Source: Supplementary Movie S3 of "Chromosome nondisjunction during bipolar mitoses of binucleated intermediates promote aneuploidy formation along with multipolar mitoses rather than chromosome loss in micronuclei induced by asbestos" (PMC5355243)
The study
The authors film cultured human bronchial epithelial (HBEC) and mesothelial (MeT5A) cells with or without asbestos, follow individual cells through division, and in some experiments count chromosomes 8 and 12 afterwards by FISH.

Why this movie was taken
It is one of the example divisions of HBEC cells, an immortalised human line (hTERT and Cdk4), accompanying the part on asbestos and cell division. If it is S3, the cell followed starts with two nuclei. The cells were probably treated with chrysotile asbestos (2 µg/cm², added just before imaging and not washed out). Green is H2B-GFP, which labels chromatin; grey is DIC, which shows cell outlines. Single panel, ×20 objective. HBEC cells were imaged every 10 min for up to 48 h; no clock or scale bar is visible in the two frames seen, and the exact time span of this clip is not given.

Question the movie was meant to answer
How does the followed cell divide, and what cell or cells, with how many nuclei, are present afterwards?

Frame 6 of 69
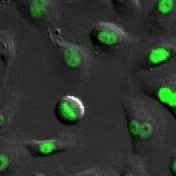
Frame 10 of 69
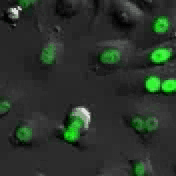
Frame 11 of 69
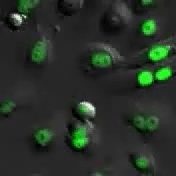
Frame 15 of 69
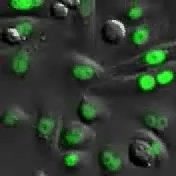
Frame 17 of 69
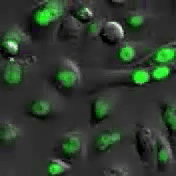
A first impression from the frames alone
Two equally bright interphase nuclei go from contact to wide separation on one tensed strand, possibly a binucleate cell splitting without mitosis. Seen: the two nuclei touch in frames 6-8. They line up on one narrow track by about frame 18 and then move apart, with short pauses, until the gap is several nuclear lengths (frames 64-66). Their H2B-GFP stays similarly bright, clearly brighter than most cells, and uncondensed. Both nuclei become elongated along the strand while cytoplasm thins between them and broadens at the outer ends. Inference: matched brightness and initial contact suggest sisters or one binucleate cell. Traction could be pulling one cytoplasm in two (cytofission), the reverse of what the followed daughters do. An unsevered bridge from a division before the film, or two cells with linked tails, fits as well. If it is cytofission, counts of binucleate cells at a fixed time would miss cells that later split.

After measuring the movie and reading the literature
Two touching nuclei drift apart on a strand
In one pair of cells in an asbestos experiment, two nuclei that start in contact end about five nuclear lengths apart along one thin strand over about nine hours, without dividing, but the film cannot show whether they began as one two-nucleus cell, as sisters from an earlier division, or as two linked neighbours.

What cannot be tested comes first. The pair's origin is off-field, there is no membrane, dye or midbody marker, and the end of the strand is at the limit of the image. So the cause is open, and everything below concerns one pair in one movie.

Two bright background nuclei do go from contact to wide separation. They form one blob at frames 7-9 and are 18 px apart at frame 10. The distance rises to 105 px at frame 66, about five nuclear lengths, but falls several times on the way, most clearly from 85 to 75 px at frames 51-55, and ends at 95 px. With 57 unique frames at 10 min, fitted to the published time stamps, this takes about nine hours. The nuclei lengthen and never condense. Passing bright nuclei are not confused with them.

The first reader's brightness argument fails, because the display is near its ceiling and an unrelated neighbour is just as bright.

The gap holds a broad cord at frames 30-40 and a thin thread later, though the width reading is unreliable where other cells overlap. Stretching one cytoplasm would look like this; so would overlapping tails, and other processes cross the strand. At the end, contrast drops to background in some frames and not others, showing neither continuity nor severing.

The paper's movie S2 gives an ordinary precedent: one pair of sisters from a filmed mitosis stretches to 4.7 nuclear lengths on a thread, then merges. The authors measure prolonged bridges, with HBEC means under three hours and rare long outliers. A second chrysotile study saw 4-16 h in cytokinesis before regression. An unsevered bridge from an unseen division is my leading reading, at about 45%. Its weaknesses are the nine-hour duration and the early breadth of the cord. A binucleate cell splitting in interphase is about 25-30%, and two neighbours with linked tails about 25%. Neither of two binucleate neighbours measured split, one of them with a tracking gap.

The source does not discuss the pair; Fig. 1A-c crops to the followed cell. Figures 3-5 were not opened. Cytofission of human cells is, from memory, already published, though not retrieved here. This is a real but ambiguous single case of a known kind. A membrane label and earlier footage would settle it.

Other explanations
1. One binucleate cell splitting in interphase (cytofission), about 30%. For: nuclei in contact at frames 5-9 with no furrow visible between them; a broad cord later thin; no mitosis. Against: contact occurs at the field edge in a compressed 176 px movie where a furrow could be missed; no membrane marker; severing not shown; 0 of 2 established binucleate neighbours measured split. Those two are the dim neighbour here (blob 21-29 px, frames 1-32, lost at 13-19 so identity across the gap is assumed; it lengthened from 20.7 to 27.2 px) and one in S6 (19-28 px, frames 1-41). Two cells cannot set a rate.
2. Two separate elongated cells with overlapping or adherent tails on one track, about 25%. For: nucleus A leaves along the same line at frames 16-20 and other processes cross the strand at frames 37-46 and 60-69; saturated brightness says nothing on kinship. Against: the nuclei stay within about 2.5 nuclear lengths for the first five hours, and the strand looks like one line.
3. Tracking swap, splice or drift, under 3%. Duplicates only repeat frames, distance is relative, identity holds by eye.

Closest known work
Nearest opened: PMC5355243 (source): long-lived, elongated bridges between sisters in asbestos-treated HBEC. Same cells and similar geometry; differs in that it follows a filmed mitosis and ends in regression or abscission.
PMC4891019 (opened by keyword): chrysotile-treated RPE-1 and LC-HK2 cells, about 20% of those in mitosis regress after 4-16 h in cytokinesis; some sever the bridge, some seem to resolve it and then fuse. Supports hours-long tethers; I saw no interphase splitting there.
PMC7349700 (not opened, abstract only): unilateral furrows in fused multinucleate Dictyostelium.
Memory only, not retrieved: Choudhary and colleagues, PNAS 2013, interphase cytofission of human cells after failed cytokinesis.
Left as new: one undescribed background pair with unknown origin and outcome.

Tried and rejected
Kinship from equal brightness: rejected, display near ceiling and unrelated nucleus A equally bright.
Swap with passing nuclei: rejected frame by frame.
Strand breakage at the end: not shown; contrast is at background in frames 64, 67 and 69 but above it at 65-66.
First control tracking failed, jumping to other nuclei; replaced by blob length, with a gap at frames 13-19 for the dim pair. The followed pair's blob also read 36 px at frames 31 and 43, so blob length is noisy and it was not counted as a control.
Searches for human cytofission found no direct match.

